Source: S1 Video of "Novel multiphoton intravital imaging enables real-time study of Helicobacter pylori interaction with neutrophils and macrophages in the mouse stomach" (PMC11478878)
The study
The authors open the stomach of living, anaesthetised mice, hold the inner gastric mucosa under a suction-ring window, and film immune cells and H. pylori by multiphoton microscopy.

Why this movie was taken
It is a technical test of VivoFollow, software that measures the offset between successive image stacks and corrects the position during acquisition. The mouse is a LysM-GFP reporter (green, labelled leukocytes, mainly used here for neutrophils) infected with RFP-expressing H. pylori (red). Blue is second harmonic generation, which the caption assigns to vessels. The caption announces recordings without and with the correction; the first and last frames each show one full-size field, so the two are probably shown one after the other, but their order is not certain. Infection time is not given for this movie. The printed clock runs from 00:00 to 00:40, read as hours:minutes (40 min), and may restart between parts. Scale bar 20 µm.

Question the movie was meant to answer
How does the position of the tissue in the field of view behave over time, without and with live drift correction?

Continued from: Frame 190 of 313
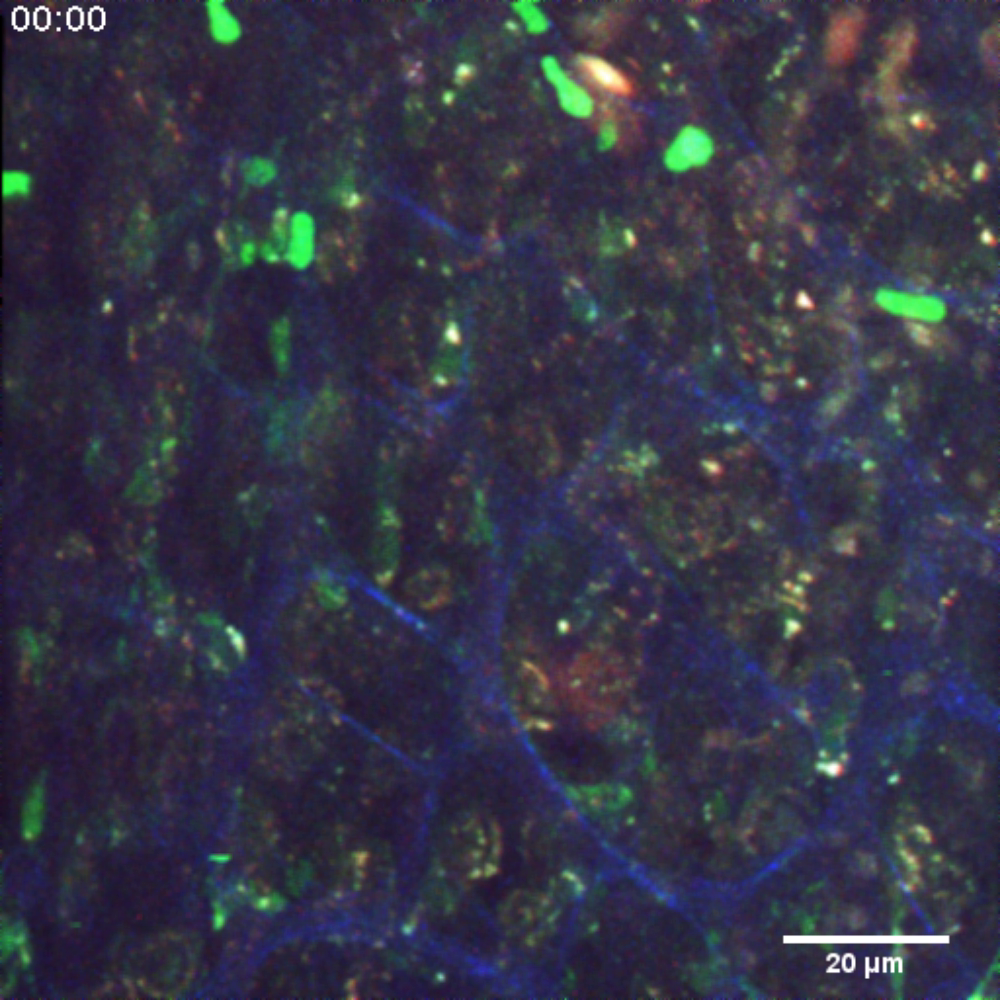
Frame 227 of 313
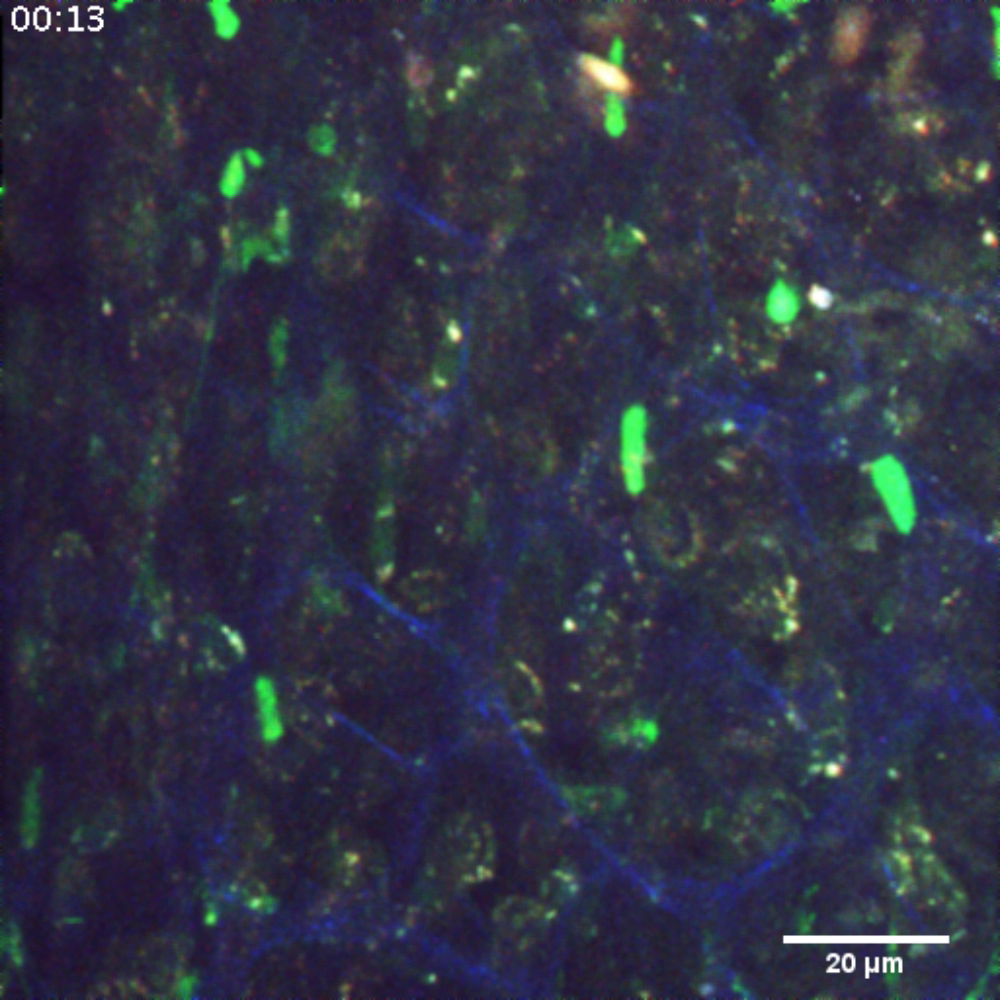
Live correction now keeps the mucosa almost still: fibre forks and granular cells stay within about 1 µm over 13 minutes, against roughly 20 µm in the same time without it. Cell changes can therefore be read almost directly. Some residual change remains, since the RFP-channel patch in the large gland fades and nearby granular profiles alter, suggesting a slight depth shift; bleaching or real movement of that material is also possible.

LysM-GFP cells, probably neutrophils, keep exchanging. The rod on the faint strand is gone by 2 minutes; the compact cell elongates by 9 and is gone by 11. A wedge-shaped cell occupies one site at 6, is absent at 9 and 11, and that site is filled again at 13, as expected of a shared capillary segment. One rod shortens and advances about 8 µm between 9 and 13 minutes; if it is one cell, roughly 2 µm per minute on steady tissue suggests crawling.

Bright cells now lie across the field, so their earlier one-sided clustering was transient and needs no tilted plane.

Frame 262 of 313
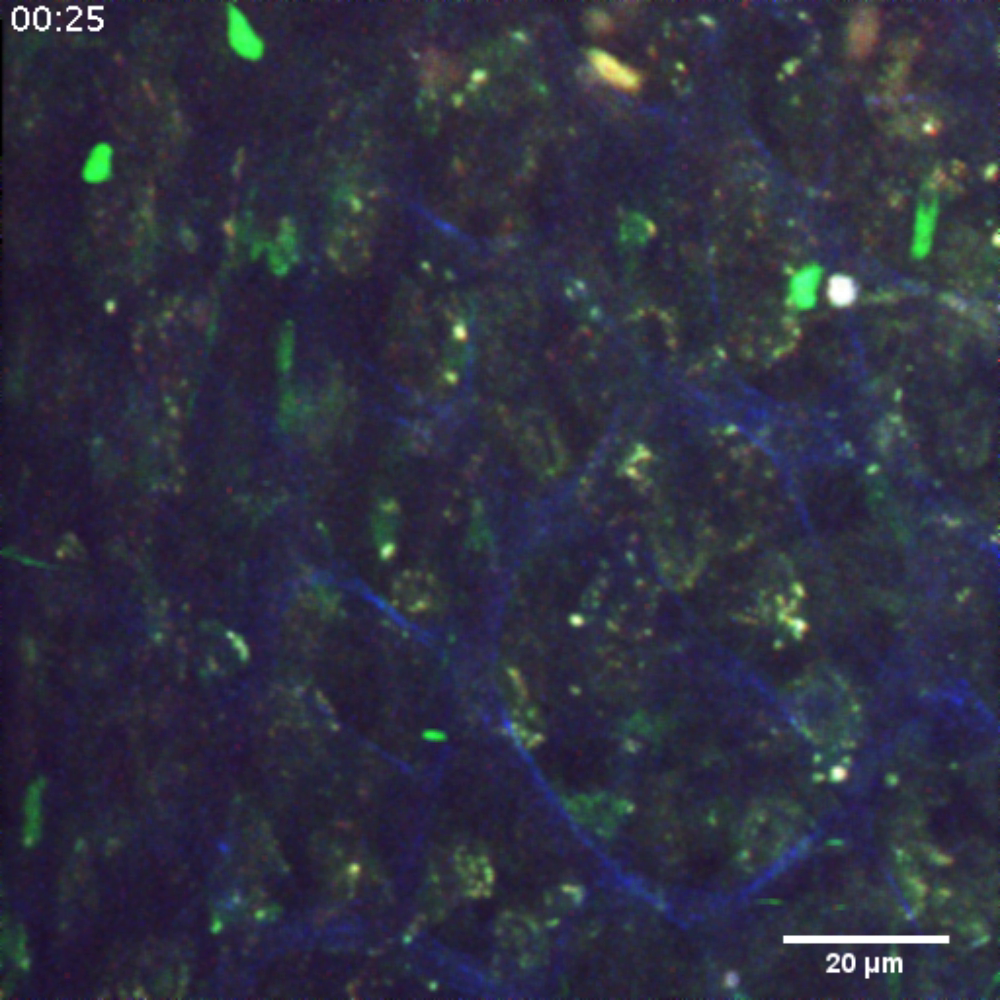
Strongly LysM-GFP-positive cells are exchanging through a mucosa that live correction holds nearly still: most fibre forks and granules stay within 1-2 µm over 12 minutes. One rod lengthens from about 10 to 13 µm by 15 minutes and is gone at 16. A V-shaped cell shows only at 17, and a cell that arrives at 18 is round, about 4-5 µm across, at 19 and 20 and gone at 21. Most bright cells from 13 minutes have left by 25, when thin streaks again suggest cells passing in flow. With lateral drift removed, this supports real transit, probably of neutrophils in capillaries, although altered granular profiles leave room for small depth shifts.

Three cells behave differently. One at the tissue margin has held its place since the recording began, so long holding is not peculiar to the first site. A rod advances about 12-13 µm between 20 and 23 minutes, then slows sharply; if it is one cell, crawling or intermittent flow fits. Another cell stays beside a bright multichannel body, becoming angular. Both shift about 3 µm, more than nearby landmarks, suggesting local deformation or attachment. Dim branched GFP cells remain, as expected of resident macrophages.

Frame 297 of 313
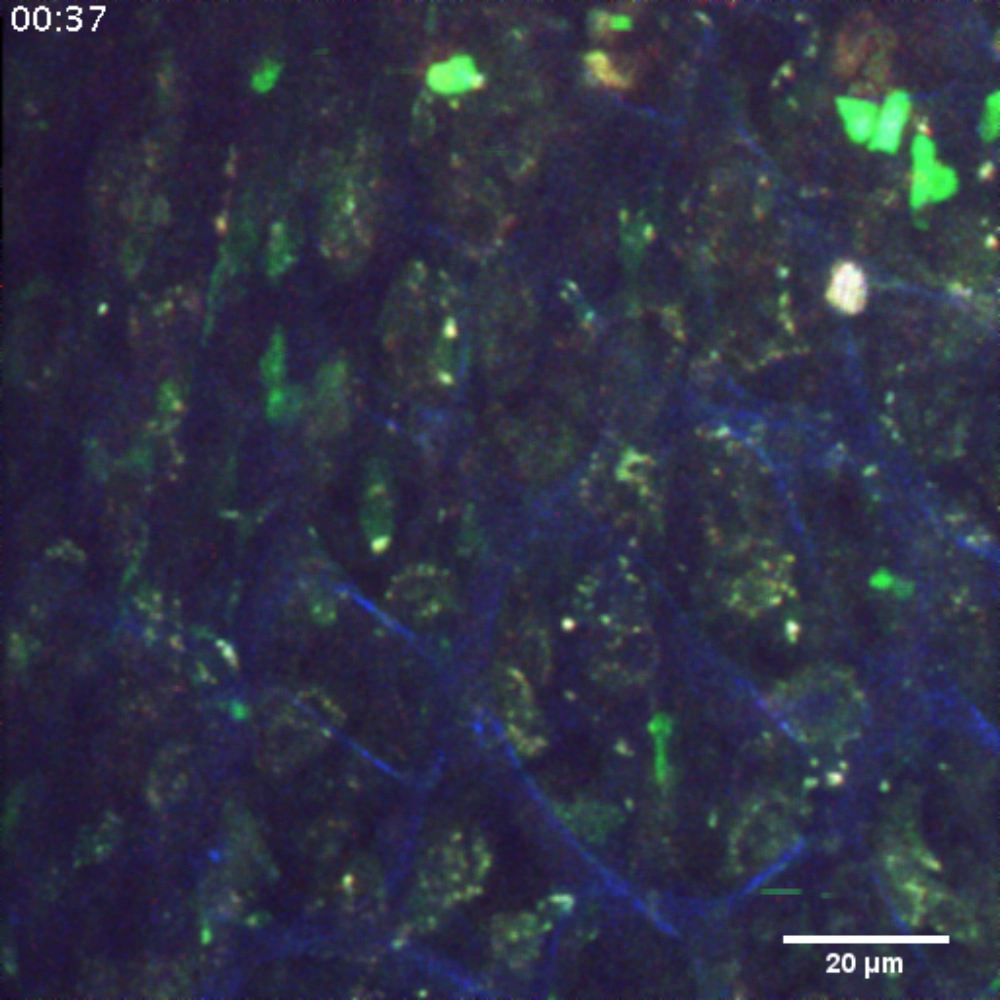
LysM-GFP cells, probably neutrophils, gather on tissue that correction still holds within about 1-2 µm for most landmarks. The cell beside the multichannel body stays until 27 minutes, then leaves: if it is one cell, it travels about 20 µm by 31, at 4-6 µm per minute and with changing shape, which favours crawling over free flow. The supposed attachment was therefore temporary at most. A second cell appears near its path at 31 and two lie side by side at 33. Nearby, a rod folds into a forked body and is held from about 27 minutes; by 35 one of the two has bent over to meet it, so the lobed body they form is probably two cells. By 37 two further cells press together beside it. This could be early clustering toward a local cue, or crowding in one vessel segment.

Elsewhere, bright cells visible at one time point, and streaks, fit continued transit, while a cell present since 32 stretches into a rod about 9 µm long with a bulbous end. The cell long held at the margin also lets go after 25 minutes, shifts a few micrometres and dims. The multichannel body fades almost completely by 28 and returns, larger, at 35 in much the same place. Fine tissue texture changes a little more than usual at both moments, suggesting depth shifts that correction did not remove, though movement of the body itself is possible.

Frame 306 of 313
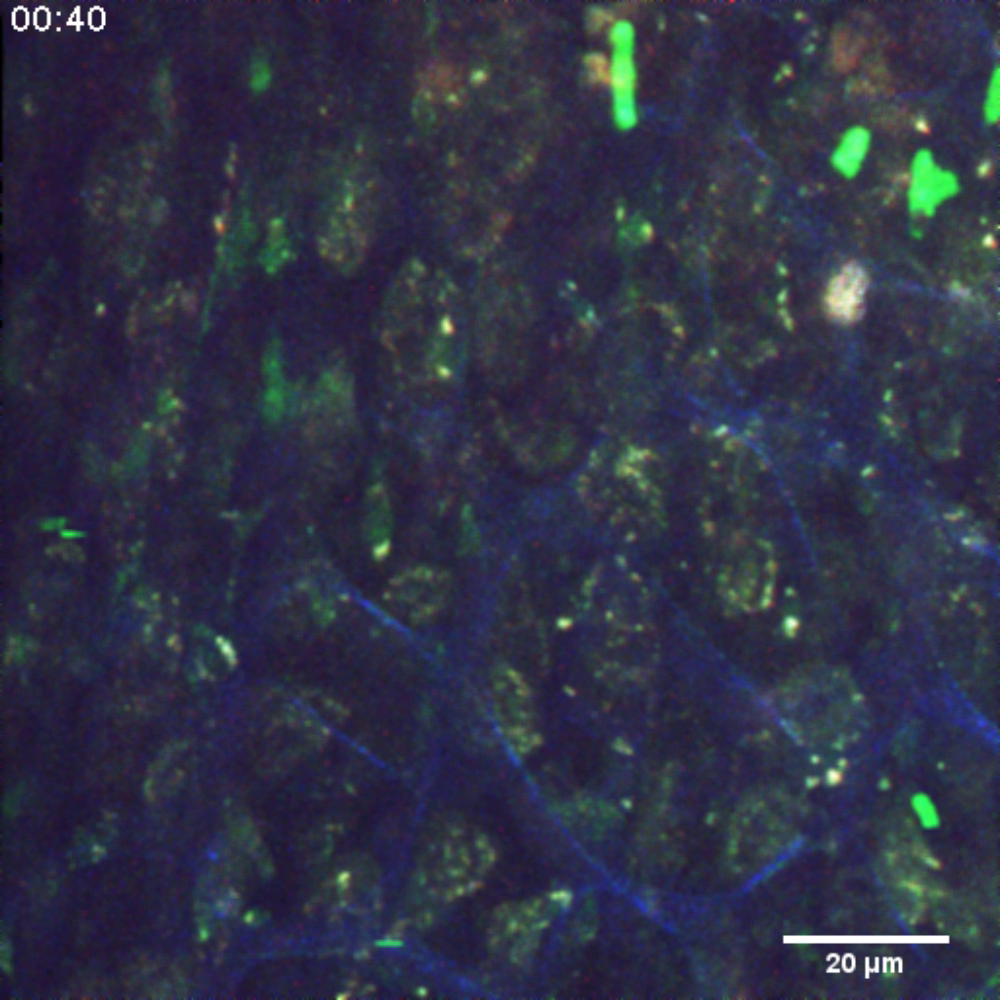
The small group of LysM-GFP cells, probably neutrophils, partly disperses, so early clustering now looks less likely than temporary crowding. One of the two pressed-together cells is gone by 38 minutes, and the other compacts to about 6 by 4 µm. The lobed body beside them stays, but its upper arm shortens, so it is held in place while still deforming.

Where only a small bright fragment showed at 37 minutes, a rod about 10 µm long appears at 38 and reaches about 13 by 3 µm by 40. It extends mainly at one end, as expected of a neutrophil spreading along a capillary.

Elsewhere turnover continues: the bulb-ended rod is gone by 38, a compact cell shows beside a fibre only at 38, and a dim strip lies along the strand below the multichannel body only at 39. Short streaks again fit passage in flow.

Most fixed landmarks stay within about 1 µm, so lateral drift cannot explain these exchanges, though small depth shifts may hide some cells.

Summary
The living gastric mucosa is a perfused, soft sheet. Leukocytes move through it while its epithelium and second-harmonic scaffold can shift as a whole. In the first recording, labelled as uncorrected, the wall crept one way by about 34 µm in 22 minutes and 50-55 µm in 42, with lurches near 14 and 23 minutes. Relaxation of the held tissue plus small contractions or slips probably caused this.

Strongly LysM-GFP-positive cells, probably neutrophils, behaved in three ways. One stayed against its strand for all 42 minutes, and another held from 5 to 27 minutes before sliding away. Others appeared and vanished within minutes, often as narrow rods and sometimes at one repeatedly used spot, as expected of capillary transit. From about 20 minutes, some deformed and advanced from a fork along a lower strand, and at least two turned off it by 39.

In the corrected recording, at what looks like another site in a stomach infected for six weeks (the same recording is S4 Video), the tissue stayed nearly still laterally. Cells kept exchanging, one was held for over 20 minutes, one seemed to crawl about 20 µm between 27 and 31 minutes, and a small group formed by 37 and partly dispersed by 40.

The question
Without correction, the tissue slides progressively across nearly half the field. With it, the field as a whole stays within about 1-1.5 µm of where it began and most landmarks within about 1-2 µm over each stretch compared, while leukocytes still move. Frames 1 and 161 carry the cards naming the two recordings; frames 31, 95 and 130 show the drift, with the arrested neutrophil as marker; frames 190, 227, 262, 297 and 306 show the stability.

The movie answers clearly for lateral position but only partly for correction as the cause. There is one recording per condition, the sites look different, and no measured offsets are shown, so the second site may have drifted less anyway. Depth is less well held: fine tissue texture changes gradually in both recordings, and one bright body fades and returns under correction. Slow axial creep, movement inside cells or both could explain this. Local deformation of about 2-3 µm also remains.

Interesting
1. Leukocytes repeatedly entered one strand from the same fork and turned off at one point (19-41 minutes). This could be a capillary fork or a preferred exit gap. In infected mouse skin, sausage-shaped neutrophils crawl inside capillaries without leaving them (PMC4192594), so the narrow shape alone does not show exit. I am fairly sure of the shared route, unsure whether cells left the vessel. A vessel dye or CD31 label with fast image stacks would decide.

2. Strongly GFP-positive cells exchanged within minutes, yet a few stayed put for 20 minutes or more. The stomach may hold neutrophils in capillaries by squeezing or adhesion. Turnover is likely; the mechanism is a guess. Injected Ly6G antibody, uninfected controls and integrin blockade would test identity, infection dependence and adhesion.

3. Rounded granular bodies emitted in the GFP and RFP channels, and a 10 µm RFP patch faded in a gland. Most are probably autofluorescent epithelial cells or phagocytes; the patch could be clustered bacteria. My confidence is moderate for the bodies, low for the patch. Spectral imaging, uninfected non-reporter mice and *H. pylori* antibody staining of the same site would separate these.

